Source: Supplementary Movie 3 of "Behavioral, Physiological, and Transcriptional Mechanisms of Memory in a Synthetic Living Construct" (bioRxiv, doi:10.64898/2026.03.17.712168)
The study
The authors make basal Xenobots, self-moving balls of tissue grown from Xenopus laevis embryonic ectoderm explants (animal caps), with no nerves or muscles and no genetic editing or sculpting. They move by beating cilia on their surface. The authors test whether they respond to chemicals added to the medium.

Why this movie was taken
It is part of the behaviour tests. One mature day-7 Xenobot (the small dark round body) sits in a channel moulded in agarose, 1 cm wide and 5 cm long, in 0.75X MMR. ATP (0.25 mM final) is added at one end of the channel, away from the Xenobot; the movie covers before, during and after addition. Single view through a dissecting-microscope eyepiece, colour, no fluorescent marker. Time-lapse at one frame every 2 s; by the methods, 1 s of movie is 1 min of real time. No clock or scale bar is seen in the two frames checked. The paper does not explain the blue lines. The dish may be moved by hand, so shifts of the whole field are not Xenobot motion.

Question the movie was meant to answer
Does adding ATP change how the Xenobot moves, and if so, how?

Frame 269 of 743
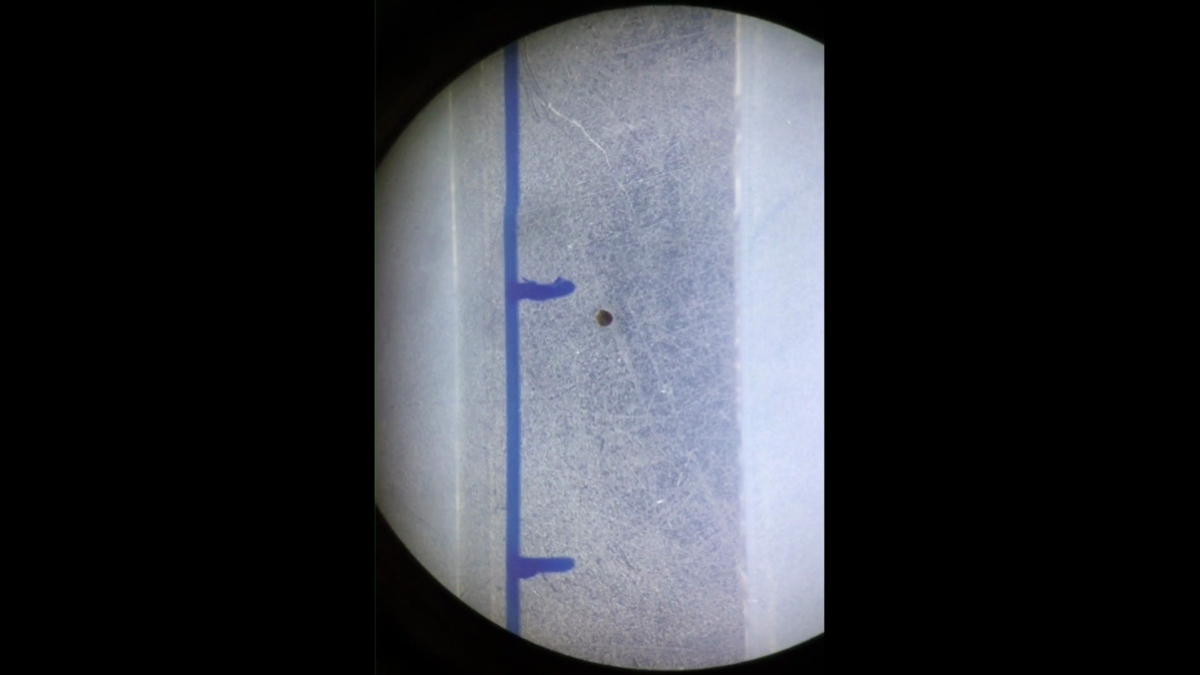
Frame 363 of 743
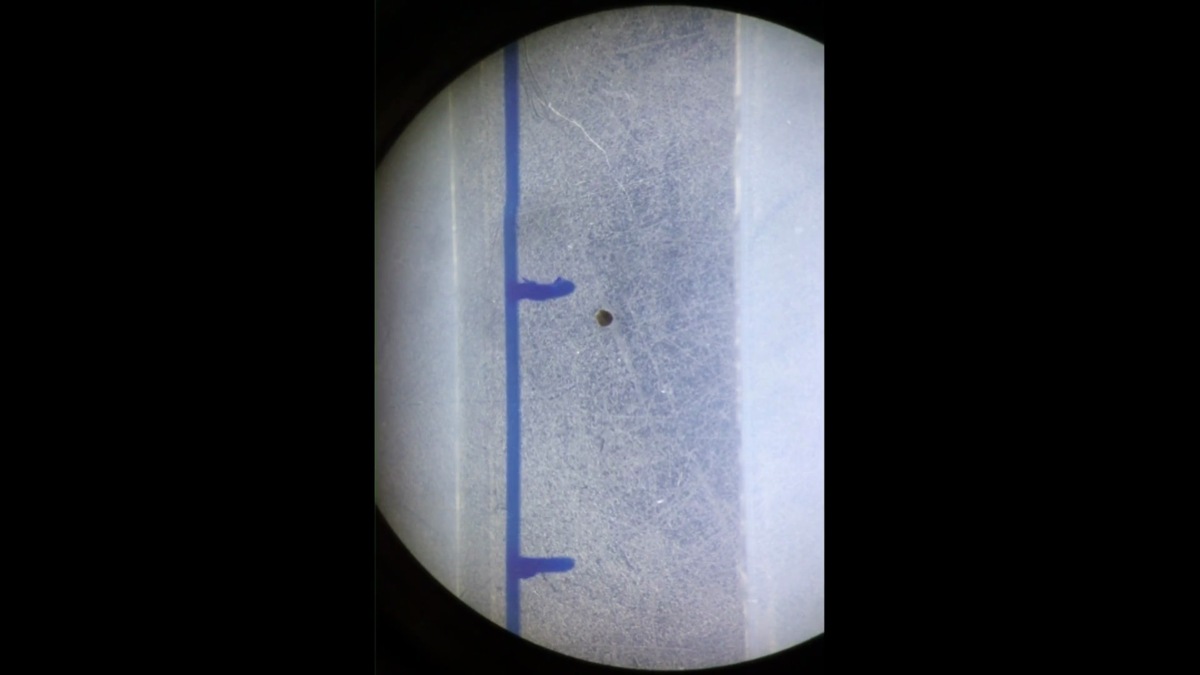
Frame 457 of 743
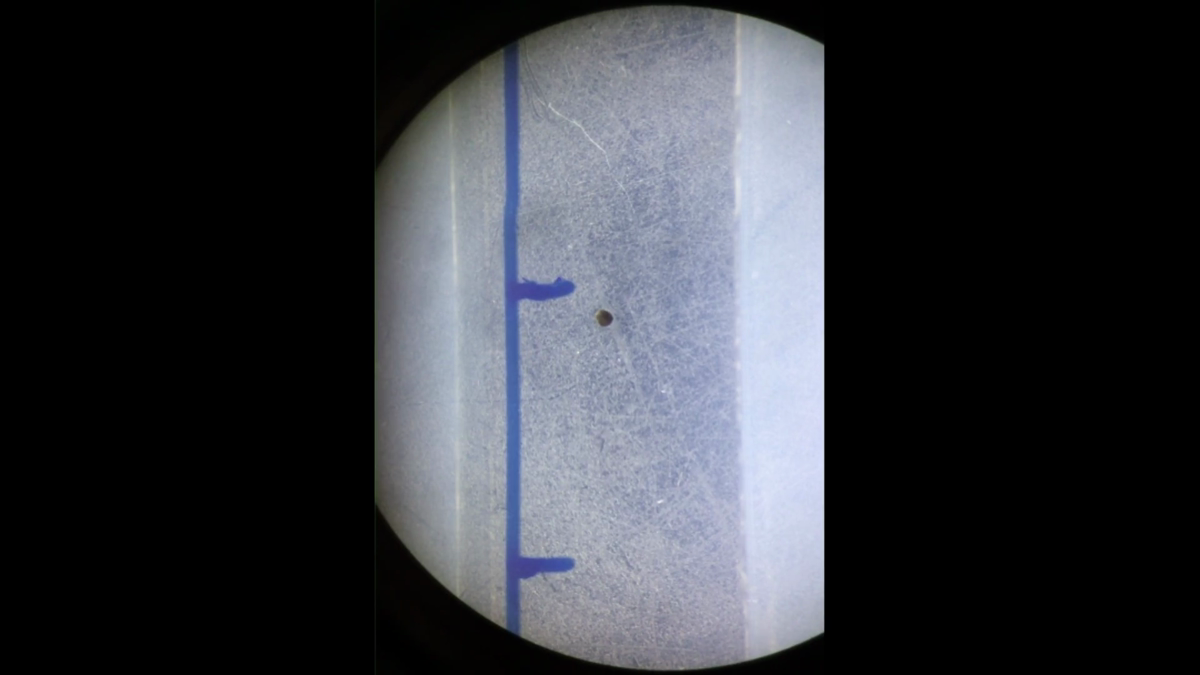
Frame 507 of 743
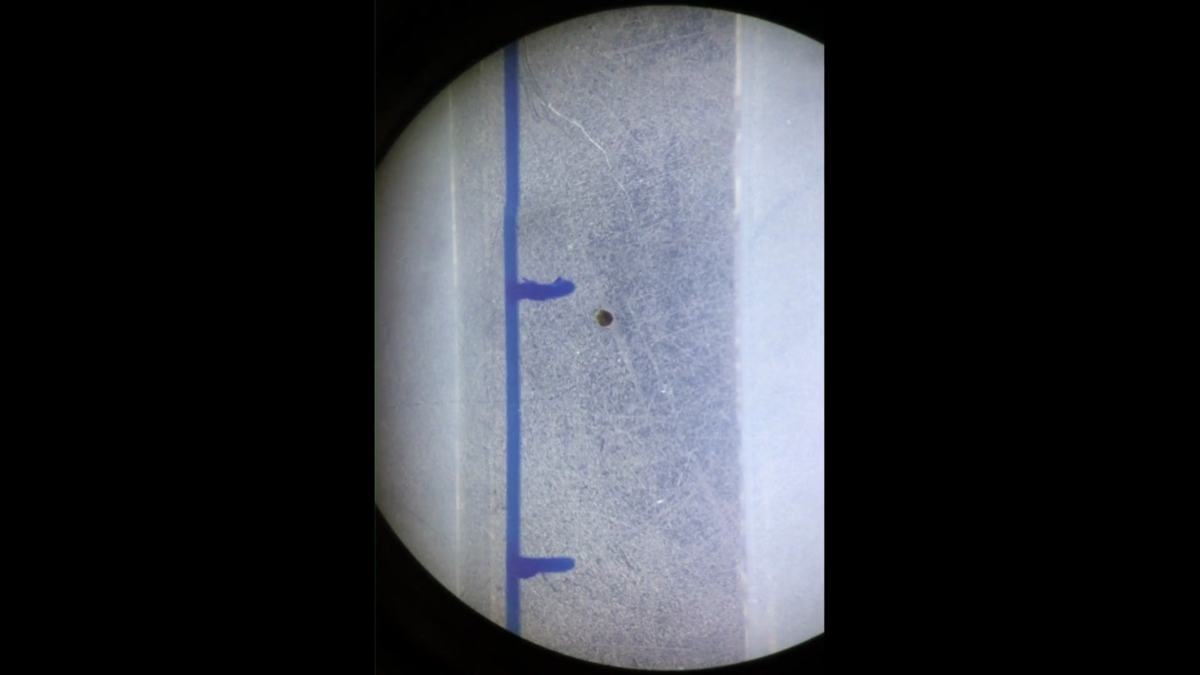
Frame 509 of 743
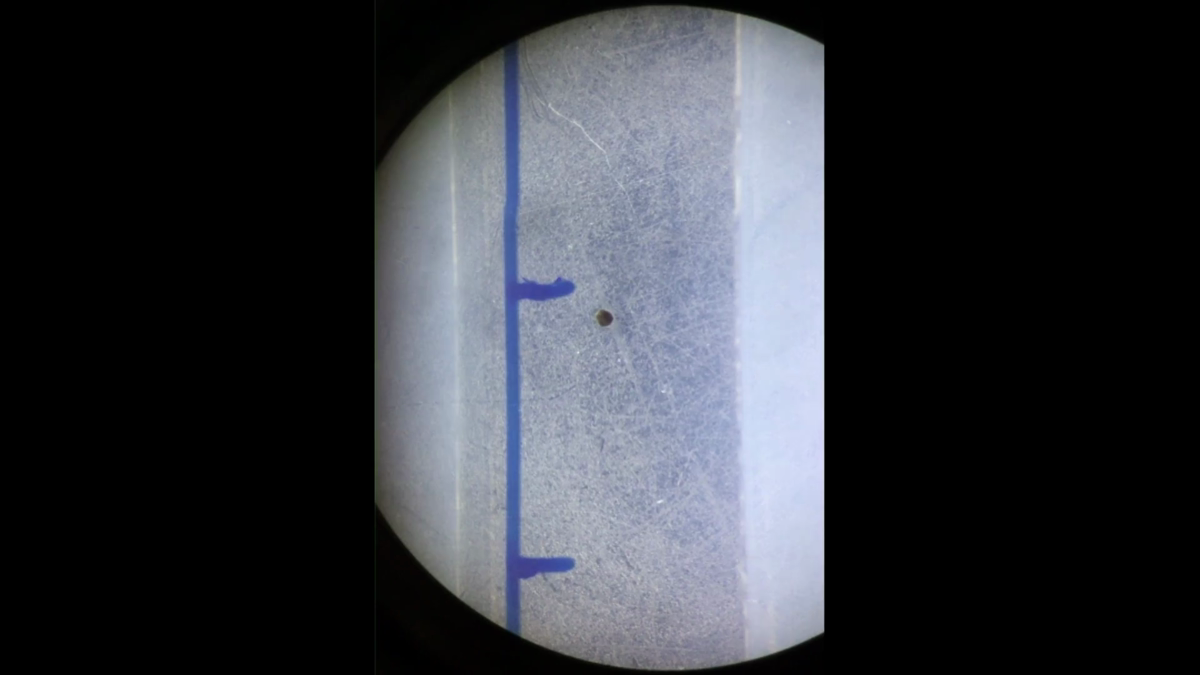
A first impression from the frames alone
A stop of about 15.5 min without recovery or even pivoting. Seen: place, outline and pale edge stay fixed for the time of more than twelve baseline laps, with no twitch, slow turn or failed restart. Known: in other ciliated epithelia ATP usually raises calcium and often speeds beating, and receptor responses often adapt, so a long loss of motility is not the simple expectation. Inference: the state is sustained by lasting signalling, a breakdown product such as adenosine, mucus, floor contact or ciliary damage. One animal with no vehicle control or washout leaves ATP as the likely trigger, not the proven one.

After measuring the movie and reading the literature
ATP-treated Xenobot lies still for fifteen minutes
In one movie of one Xenobot, a ball of ciliated frog tissue that had been circling once every 70 seconds stopped after ATP was added and neither moved nor turned measurably for about 15 minutes, until the dish was shaken; the paper already reports such stops, and says that washing ATP away restores movement.

What is missing comes first. This is one Xenobot with one stop and one shake. No vehicle-only, receptor-block, adenosine or tracer test exists for it, so cause and mechanism are untested here.

The observation holds. Before ATP the Xenobot made four laps at 70 s each and 1.15 px/s, turning with its orbit. About 100 s after the ATP label it halted, crept about 2 px with a small backward turn, and from frame 207 to 667 (15.3 min, about 13 laps) its centre stayed within 0.5 px and its orientation within about 2 degrees. Strict stillness begins ten frames later than the first reader said. The clip is not frozen: noise changes and loose spots cross the field, and the tracker follows both laps and creep.

The stop is already in the paper, which cites this movie, explains the shake as a check for being stuck, and says that washing ATP away restores rotation. Fig 1J shows 9 of 9 Xenobots slowing, but 4 of 9 still rotating and by subtraction 5 of 9 at zero. A complete stop is thus common, not general. Motion loss appears in Movies 14 and 16, possibly one animal; neither tests fifteen minutes. Movie 2, with food colour and extract, shows no stop in 900 frames.

The reader's interpretation is partly supported. ATP as trigger fits the timing and the paper's counts. Lasting signalling gets indirect support from raised calcium fluctuation during 15 min of ATP (N=4, Fig 6). Damage is unlikely given the reported recovery. Adenosine and mucus have no evidence either way. The authors propose lost coordination between cells with cilia still beating, and flow in their animals falls but does not vanish.

Two details, absent from the passages I read, fit this less simply. Speed dipped, returned to 1.15 px/s, and fell to 0.06 within two frame intervals. After the shake the body followed a slowing curve for over two minutes, heading 4-29 degrees from its former swimming axis, against 0-6 degrees in held-out laps. Against a reading of residual thrust: the error grows with time, turning nearly ends by frame 700, chance gives such alignment about one time in six, a passive glide is not excluded, and the shadow shows no settling. I give floor contact with residual thrust one in five.

Nearest other work opened: PMC12516192 (ATP acting through P2Y2 on the same tissue source, contraction rather than motility) and PMC12015265 (Xenobots responding to vibration). Verdict: correct, mostly reported already, low novelty.

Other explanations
1. Floor contact or adhesion holding a body that still makes some directed thrust (about 0.2). For: halt from full speed; less than 0.5 px movement although flow persists in other ATP-treated bodies; post-shake heading 4-29 deg from the baseline axis against 0-6 deg in held-out baseline laps, with turning in the same sense. Against: the heading error grows with time, from -4 to -29 deg; turning nearly ends by frame 700 although the body still glides; motion dies away; 1 shake in 1 animal; a single random drift direction would fall within 29 deg about 16% of the time; shadow offset beside the body shows no settling; the authors read the shake as showing it was not stuck.
2. Passive glide or roll after the shake. For: decay, and turning that ends early. Against: 82 s is long for slosh in a shallow channel (inference); a few loose spots near the top of the field did not share the rightward motion, but they are far from the body and perhaps in another plane. Not excluded.
3. Vibration as a stimulus restarting cilia (low). Basal Xenobots are reported to respond to sound vibration. Untested.
4. Spontaneous stop unrelated to ATP (about 0.05). Against: timing, Fig 1J 9 of 9 falling, Movie 2.
5. Ciliary damage or death (below 0.05). Against: reported recovery, beating cilia.
6. Frozen or spliced video (below 0.02). Against: checks.

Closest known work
Nearest: the source preprint 10.64898/2026.03.17.712168 (opened): same movie, same stop, shake and washout. Left as new: only the numbers for one animal (15.3 min, under 0.5 px, about 2 deg), the halt from full speed and the post-shake heading.
PMC12015265 (opened, keyword passages): basal Xenobots change motion with sound vibration; same construct, other stimulus; ATP arrest not found in those passages.
PMC12516192 (opened, keyword passages): extracellular ATP acts through P2Y2 in Xenopus ectoderm and animal caps, ATPgammaS works too; same tissue source and ligand, but contraction in early embryos, not motility.
PMC2791093 (not opened, search result only): adenosine A2B raises ciliary beat frequency in mouse ependyma; opposite direction.
PMC5531833 (not opened, search result only): coordinated ciliary arrests in Platynereis larvae, under nerve control.

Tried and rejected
- Frozen or looped frames: rejected.
- Slow pivot hidden in the stop: rejected above about 2 deg.
- Settling read from the shadow: no clear change in offset; poor contrast in the stop.
- Loose spots as proof of continuing flow in this animal: rejected; the bright one passed over the body without clear deflection and may be in another plane or self-moving.
- Brightness steps at the body edge: small and field-wide, put down to compression or lighting.
- Direct matching of all frames to frame 301 gave weaker matches (correlation about 0.54-0.66) than matching to baseline frames (0.74-0.82), so the latter is used; the former gives body-frame heading -178 deg after the shake against -160 deg at baseline.
- Decay of post-shake motion as water slosh: not settled.
- Stop as a property of all ATP-treated Xenobots: rejected, 4 of 9 in Fig 1J keep rotating.

